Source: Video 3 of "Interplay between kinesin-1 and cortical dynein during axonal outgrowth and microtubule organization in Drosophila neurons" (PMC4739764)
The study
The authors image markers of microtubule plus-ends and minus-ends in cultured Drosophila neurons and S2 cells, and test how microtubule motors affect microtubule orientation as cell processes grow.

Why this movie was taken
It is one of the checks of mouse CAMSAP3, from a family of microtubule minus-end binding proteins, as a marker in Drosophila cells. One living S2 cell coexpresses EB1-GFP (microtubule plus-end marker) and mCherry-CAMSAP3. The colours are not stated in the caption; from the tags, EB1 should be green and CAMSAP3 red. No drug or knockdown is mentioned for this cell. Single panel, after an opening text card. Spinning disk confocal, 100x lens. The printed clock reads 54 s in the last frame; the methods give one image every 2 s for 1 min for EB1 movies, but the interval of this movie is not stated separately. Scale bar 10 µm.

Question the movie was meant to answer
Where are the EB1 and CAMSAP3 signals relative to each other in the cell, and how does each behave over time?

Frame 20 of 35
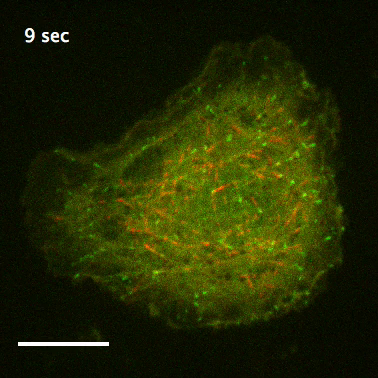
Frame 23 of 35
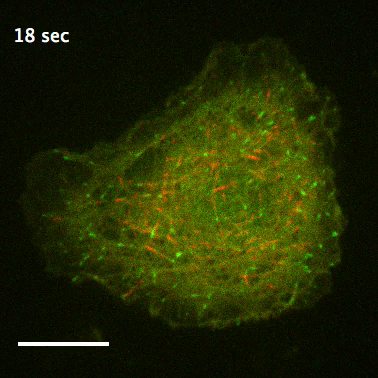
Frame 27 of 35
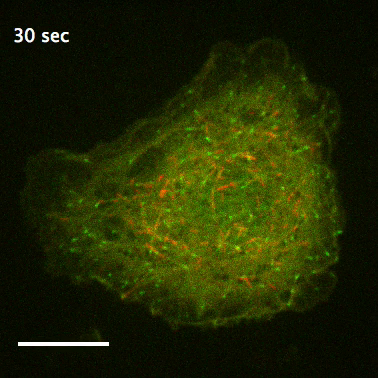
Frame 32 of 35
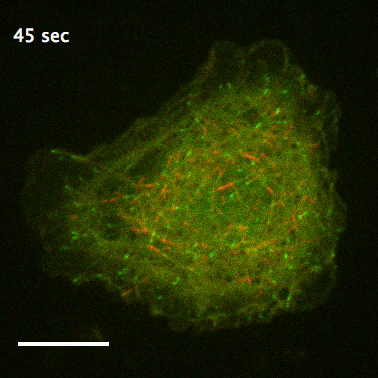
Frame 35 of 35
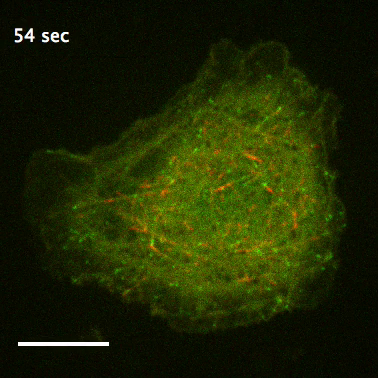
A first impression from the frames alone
A CAMSAP3-lined microtubule reaches the edge and carries EB1 on its outer tip for about 20 s. Seen: the outer end of a CAMSAP3 rod advances about 1.4 µm to the margin between 6 and 18 s, at a rate similar to the comets (about 0.12 µm/s), then stays there with EB1 on its outer tip from about 21 to 42 s. Known: minus-ends grow much more slowly than this, and kinesin-1 slides microtubules in S2 cells. Inference: this is longer than a passing crossing should last. A CAMSAP3-bearing end may have been pushed outward, as proposed for minus-end-out microtubules in early neurites, and met a stalled plus-end at the cortex. CAMSAP3 may instead coat a short microtubule up to its plus-end, or EB1 may sit on the CAMSAP3-bearing end itself. The last two would weaken the use of the pair as exclusive polarity markers.

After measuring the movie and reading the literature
CAMSAP3 rod reaches a shared EB1 site
In one event in one fly cell, a rod marked by a microtubule minus-end protein moved about 2 µm to the cell edge and shared a spot with the plus-end protein EB1 for about 21 s; EB1 was already at that spot before the rod came, so separate microtubules meeting there is the likeliest, but unproven, reason.

What cannot be tested comes first: this cell has no tubulin label, raw channels, z-sections or motor depletion, and the finding is one event in one cell. No other rod met the margin criteria, and no other listed movie carries both markers by caption.

The event itself is real. A CAMSAP3 rod beside the narrow lobe advances about 2 µm to the margin between 6 and 21 s, at about 0.13 µm/s, and stays to the end. EB1 lies on its outer tip at 4 to 9 times the background variation from 21 to 42 s. A comet does raise the red signal by about 1.1 units, but the tip's red is 4.6-5.6 and forms a rod, so bleed-through is not the whole cause.

The likeliest reading is that separate microtubules converge there. EB1 occupied the same pixel from 3 to 12 s, before the rod. Another EB1 spot lay 5 to 6.5 px ahead of the rod and in line with it, and the gap closed between 6 and 9 s at every threshold tried; afterwards the order is unclear. A later rebrightening coincides with an approaching off-rod comet, though its last step is faint. EB1 dwells 18 s or longer at 29 other sites, 25 of them without strong CAMSAP3.

Several results count against this reading or limit it. Four of 29 other dwell sites do have strong red signal, more than displaced controls (mean 0.8); allowing for bleed-through the excess is not significant (1.6 expected, p=0.057), and by eye none is a margin rod tip. Where EB1 was present earlier, only 12% of margin pixels held it as steadily later. EB1 at rod ends overall is 6.0% against 4.0%, untested for significance. The early collinearity also fits a single microtubule bearing both markers, which I keep at about 18%. Sliding is not proved, because the inner end is untrackable early and the rod brightened as it advanced.

The source says EB1 and CAMSAP3 never colocalize, and enlarges a different region of this same cell. At this resolution that wording is too strong by at least this event, but the event does not show the markers are non-exclusive. The paper already describes minus ends against the membrane and EB1 at some process tips. CAMSAP3 ends at an edge or tip appear in Videos 2 and 4, but the one automatic outward run in Video 2 was interior. What remains new is one co-occupied margin point, of modest interest.

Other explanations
1. EB1 on the plus end of the same short microtubule that CAMSAP3 coats (about 18%). For: collinear at 0-12 s; EB1 at the outer tip for 21 s. The paper itself shows EB1 and CAMSAP3 0-2 µm apart on what it calls one microtubule in this cell. Against: the gap closed, needing the tip to shorten or the coat to spread; EB1 occupied the site earlier.
2. EB1 on a CAMSAP3-bearing growing minus end (about 7%). For: CAMSAP2/3 decorate growing minus ends in vitro (PMC10940162). Against: 0.13 µm/s is not slower than the comets (median 0.08 µm/s over 187 short links, a rough estimate); EB1 preceded the rod and persisted after it stopped.
3. Rod rose into focus (about 6%). For: its contrast rose. Against: the end advanced over several successive frames; a nearby margin patch did not brighten. No z-sections.
4. Bleed-through, membrane fold or projection without contact as the whole cause (about 4%). For: each comet raises red by about 1.1 z; a fold elsewhere gives signal in both channels. Against: tip red 4.6-5.6 and a distinct rod.

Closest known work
PMC4739764 (opened; source, nearest): minus-end-out microtubules against the membrane, and EB1 at some tips. Same biology; differs in that the two markers are not followed together at a margin and are said never to colocalize. What is left as new is one event with both at one margin point for about 21 s.
PMC10940162 (opened, passages only): CAMSAP2/3 decorate growing minus ends in vitro; bears on rival 2, not on cells.
Not opened, abstracts only: PMC6438692 (Patronin and minus-end-out dendrites), PMC4943857 (Shot/Patronin cortical capture of minus ends), PMC4154295 (cortical dwell time in fission yeast). Jolly 2010 and Barlan 2013 are known here only through the source's citations.

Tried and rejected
Drift, repeated frames and bleed-through as the whole cause. A cell-wide EB1 excess at rod ends: only 6.0 v 4.0% (significance not tested). EB1 dwell on red signal elsewhere: 4 of 29, above the uncorrected control, not significant after bleed correction. Other margin rods: none met the criteria. Video 2 outward run: inspected, not a margin event. Margin tracing was too noisy to show whether the rod pushed the edge. Inner rod end not trackable before 18 s. Rod-EB1 order after 9 s depends on threshold.

